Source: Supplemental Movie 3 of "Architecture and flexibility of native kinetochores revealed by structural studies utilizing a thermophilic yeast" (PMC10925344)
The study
The authors purify native kinetochores, the large protein assemblies that link chromosomes to microtubules, from the thermophilic budding yeast Kluyveromyces marxianus through tagged Dsn1 (6xHis-3xM3DK), from benomyl-treated cultures, and examine them by electron microscopy, cryo-electron tomography and atomic force microscopy (AFM).

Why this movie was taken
Static AFM images showed particles of differing shapes, which could reflect how they lay on the surface or real movement. One isolated particle was therefore imaged repeatedly by high-speed AFM, in tapping mode, on mica in liquid (BRB80 buffer with 5 mM MgCl2). There are no cells and no fluorescence: colour is height above the surface, dark (low) to light (high), 0 to 10 nm in the matching figure. Single panel, about 1 s per scan; the file may repeat scans. Scale bar 50 nm according to the caption. No structure is labelled in the frames supplied.

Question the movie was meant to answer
Does the shape of a single kinetochore particle stay the same or change over time, and if it changes, where?

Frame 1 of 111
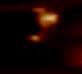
The system is a single kinetochore, purified from yeast through Dsn1 and lying on mica in buffer, with no microtubule, chromosome or cell around it. Dsn1 belongs to the Mis12 (MIND) complex, which joins the inner kinetochore on centromeric chromatin to the outer, microtubule-binding parts. The main outer part is Ndc80, known from other work as a coiled-coil rod roughly 60 nm long with globular ends and a variable hinge about 16 nm from its microtubule-binding head (PMC9993044). In the cell, many such linkers share the load from one microtubule tip as it grows and shrinks, so flexible joints could help them find and hold the lattice.

At the start the particle is extended and uneven. Most of its protein is gathered in one tall mass, with a lower lobe against one side. A smaller globular domain lies well away on the other side, about 135 nm from the mass centre to centre, and is joined to it by only a faint, low strand. The tall mass is probably the hub where the subcomplexes meet, and the outlying domain could be the end of a thin arm such as Ndc80, but height alone cannot identify either.

One scan cannot separate a flexible particle from one fixed in this pose; repeated scans will test whether the domains move relative to each other, and where. The mica and tapping tip may restrict or drive that movement.

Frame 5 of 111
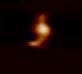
The kinetochore changes shape from one scan to the next, so the opening pose was not fixed. The broad, tall hub first flattens into a low, elongated body, then gathers into a compact globule, the tallest point so far. A narrow arm now projects from it on the side away from the outlying domain. That domain barely moves between the last two distinct scans while the hub ends about a third closer to it, so the particle is not simply drifting as one body. The strand between them survives and now reads as a higher, continuous curved linker, supporting the idea that the outlying domain belongs to the particle.

Probably the hub's subcomplexes are repacking around flexible joints while the outlying domain stays stuck to the mica. The whole particle reads lower in the middle scan, so uneven tip tracking could account for some of the height change, and tip pushing for some of the movement. Repeated scans leave only three distinct poses here, too few to show whether they recur.

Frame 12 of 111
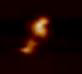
The kinetochore re-extends, mostly in one step. Between two scans the outlying domain moves away from the hub until their separation is roughly half as large again, then stays near that distance. This corrects the earlier suggestion that the domain stays stuck to the mica: its hold is at most intermittent. The linker drops to a faint bead as the domain moves off, then returns as a thicker, bent segment still attached to the domain, with only a low stretch next to the hub. That low stretch could be a thin, flexible hinge, or protein moving too fast for the tip to trace.

The hub changes more gradually. The compact globule spreads, its narrow arm is no longer distinct, and a notch deepens on one side over successive scans until two lobes flank a cleft. Probably its subcomplexes are loosening around internal joints, with the arm folded into one lobe. The particle thus seems flexible both within the hub and at the linker, although tip pushing could contribute to the sudden step.

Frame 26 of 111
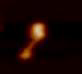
The kinetochore settles into one extended arrangement and fluctuates around it. Hub and outlying domain shift slightly the same way, but their separation changes by only a few percent, so this is mostly whole-particle drift, either on the mica or in the scan. The earlier jump therefore led to a pose that lasts, perhaps because mica contacts hold both ends.

Flexibility persists inside the hub. Its cleft shallows, reopens and is nearly closed at the end, while a faint, low protrusion appears briefly below one lobe. This corrects the suggestion of progressive loosening: the lobes probably swing about a joint, although tip tracking could alter the apparent depth of the cleft.

The linker straightens and, in the last scan, reads as a thin, continuous strand right up to the hub, its thicker part now blended into a more compact outlying domain. The low stretch was thus probably a mobile tether rather than a break, and it can change shape without the two ends moving apart.

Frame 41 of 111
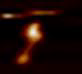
The kinetochore's hub reopens about its internal joint. It is blocky at first, with its cleft nearly closed, then splits again into two lobes within one or two scans. The cleft stays visible in later scans though its depth varies, and it remains shallower, at under about 10 nm, than the deepest openings before it (about 15 nm). The near-closure was therefore a brief excursion from a two-lobed pose rather than a lasting refolding. The hub's tallest point gathers at the vertex where the lobes meet and climbs until the end of the interval, which fits subcomplexes pivoting from a shared base and packing there. Tip pushing or uneven tracking could still contribute.

The linker stays continuous throughout, bending slightly, and the outlying domain alternates between spread and compact shapes. With the 50 nm bar, the visible strand spans very roughly 60–90 nm, depending on where its ends are drawn. That is the scale of an Ndc80-like rod but does not identify one. Hub and domain end about 10% farther apart, so most flexibility here lies within the hub.

The tall streaks in the last scan, confined to a few scan lines, are probably loose material or a tracking fault, not a new arm.

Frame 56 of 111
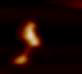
The kinetochore's hub unfolds at its internal joint, going from two lobes around a cleft to one long, shallow arc. The lobes are still sharply angled after the tall streaks clear, then open widely within a scan or two as the lower lobe swings toward the outlying domain. The hub ends about a third longer, near 120 nm, and the arc persists in later scans. Its former peak at the vertex drops and spreads along the body, then partly recovers, which fits subcomplexes unpacking around a hinge and lying flatter on the mica. A streak crossed the hub shortly before, so a disturbance from the tip or loose material may have helped release it.

The hub lengthens by some 30 nm, yet the visible linker shortens only a little, by at most about a sixth, and hub and domain centres come less than a tenth closer. The lower lobe therefore turns alongside the strand's root more than it covers or stretches it. The strand's ends blend into the lobe and the domain, so its length is a weak guide to identity. The outlying domain stays attached but ends elongated sideways, perhaps by rotating or reshaping.

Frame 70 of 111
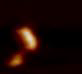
The kinetochore's hub keeps flexing and now bends both ways. The shallow arc first straightens over several scans. Then the hub's far end, away from the outlying domain, swings across the long axis, so the concave face turns toward the linker side. Over the next two scans it straightens and then passes upright, briefly restoring a weak bend of the older sense, before bending back toward the linker side in the last scan. The earlier unfolding was therefore not a move into a stable open arc. A two-way swing fits a flexible joint, or a thin mobile end, better than a hinge that only opens and closes, although rolling of the hub on the mica could look similar.

The first swing follows a tall streak beyond the hub's far end, so the tip or loose material may have helped; no such streak is visible around the second. The hub is longest while its end stands upright and shortens by about a tenth when the end folds over, but its length and peak height finish close to where they began, so it has bent rather than compacted. The faint linker holds, and hub–domain separation changes only slightly while the domain reshapes, so the largest movement is at the hub's far end.

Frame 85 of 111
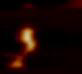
The kinetochore moves at both ends: its outlying domain swings on its tether and largely returns, while the hub gives up its far-end bend and forms a waist nearer its middle. The domain pivots by about 15° around the hub, shifting some 30 nm while the hub stays almost in place, and its separation from the hub grows from about 145 to 168 nm. It then swings most of the way back and ends near 150 nm. The tether is thus mobile and not held at a fixed length. During this the domain spreads sideways into two unequal parts, stretches toward the hub, then becomes more compact. It may contain several small domains that rearrange, or one that rolls on the mica.

The hub straightens and turns more upright. Its far lobe then rises to the tallest point of this interval while the lobe nearest the linker stays lower, and over the last scans the hub narrows between them into a shallow S. Flexibility is thus not confined to the far end. Probably subcomplexes shift about a joint inside the hub, although fine scan-line ripples at the waist show that movement during a scan, or poor tip tracking, may shape its outline. The generally lower heights in the last scan need not mean flattening.

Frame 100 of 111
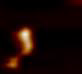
The kinetochore's hub keeps its two-lobed plan while its middle joint goes on flexing. The far lobe regains its height within a scan or two and stays the tallest part, so the low reading that closed the last interval was probably uneven tracking rather than flattening. The waist shallows, deepens, then largely fills in, leaving a nearly continuous, gently curved rod. Most of this fluctuates around one pose, which fits small rocking between subcomplexes more than another large refolding.

The lobe nearest the linker changes most: midway through, its low end reaches further toward the outlying domain and stays there. The visible strand becomes slightly shorter although hub–domain separation hardly changes, so that end has probably swung over or beside the strand's root, as it seemed to do during the earlier unfolding. Hub and domain also shift the same way together, mainly as drift. The domain alternates between compact, elongated and wedge-like shapes, still tethered, so it stays mobile or rolls locally.

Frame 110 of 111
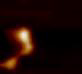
The kinetochore's hub keeps a mild bend at its middle joint, with its concave face toward the linker side. The far lobe first broadens and gains height, then the height gathers there while the hollow between the lobes deepens by a few nanometres. This is the opposite sense to the early cleft, which opened on the side away from the domain, and the same sense as the far-end swings seen midway. The hub therefore seems able to bend either way, or to roll on the mica, rather than unfolding progressively. Part of the deeper hollow comes from a low shelf that grows beside the far lobe on the same side; it could be loosely held protein or a tip-tracking tail, as it lies along the scan lines.

The outlying domain first extends along the particle's long axis and turns slightly toward it, then in one later step swings back sideways by about 7°, at nearly constant distance from the hub, suggesting a pivot on its tether. It ends stretched away from the hub, with a low tail leaving the field. This could be a flexible segment or tip drag, as it too lies along the scan lines. The linker ends as a clear strand, so through all these changes the particle has stayed connected while flexing within the hub and around the tether.

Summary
A kinetochore must hold a microtubule tip that keeps growing and shrinking, so flexible joints between its subcomplexes could be useful. Here one purified particle, with no microtubule, shows a tall hub joined by a low linker to a smaller outlying domain. Each scan is shown two or three times; the file holds 53 distinct scans, or just under a minute at about 1 s per scan.

- Frames 1–5: the hub collapsed to a compact globule and came closer to the domain.
- Frames 5–12: the particle re-extended, mostly in one step, to a hub–domain separation near 140 nm.
- Frames 12–41: a cleft between two hub lobes shallowed, nearly closed around frame 26, and reopened.
- Frames 41–56: the hub opened into a shallow arc, about a third longer.
- Frames 56–85: its far end swung both ways, the domain swung out and mostly back, then a waist formed in the hub.
- Frames 85–110: the waist partly filled and the hub kept a mild bend toward the linker side, while the domain reshaped and pivoted.

The parts stayed together throughout. Their molecular identities are unknown.

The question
The particle's shape changes over time. It changes most within the hub, and also at the outlying domain and its tether. Frames 1, 5 and 12 show the early collapse and re-extension. Frames 12, 56, 64 and 85 show a cleft, an arc, an opposite bend and a waist at similar hub–domain separations (135–151 nm), so drift of a rigid body cannot explain them.

The captions describe one particle changing mainly in its "handle" and another in its "brush head". In the companion recording the tall mass stays fairly compact in later scans while a thin arm extends more than 200 nm from it and swings to the opposite side between scans. This movie has the opposite balance, so it is probably Supplemental Movie 4, with the hub as brush head and the linker and domain as handle; that match is an inference.

The movie answers clearly whether the imaged shape changes, but only partly where and why. No part is labelled, and rolling on mica can mimic bending. A fast-scanning tip can break even streptavidin–biotin bonds (PMC7496922), and streaks preceded some changes here, though not others. One particle cannot show how common this is.

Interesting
1. The hub's bend reverses. Its concave side faces away from the domain in frames 12 and 56, but toward the linker side in frames 64 and 70, and more weakly by frame 110. The hub may have a two-way joint, or it may have rolled. Confidence is moderate for the mid-movie reversals, low for the small final bend. Test: tag one lobe and image at several tip forces.

2. Separation stays within limits after the early jump. From frame 12 on it averages 150 nm and ranges from about 130 to 170 nm while both ends reshape. It creeps from about 144 nm (frames 12–41) to 158 nm (frames 77–110), with a brief peak near frame 79. The tether therefore has some give, although mica may hold both ends. Isolated yeast Ndc80 switches between bent and open forms within seconds, and MIND opposes tight bending (PMC6516834); whether this strand is Ndc80 is unknown. Confidence is moderate for the pattern, low for the cause. Test: vary surface and salt, and compare particles depleted of Ndc80 or with an altered hinge.

3. The outlying domain switches between compact, split and wedge-like shapes, ending with a low tail, and pivots by up to about 15°. It may contain several small domains, such as clustered Ndc80 heads. Confidence is low on its make-up, as the tail could be tip drag. Test: antibody labelling, a rotated scan direction, and adding microtubules.

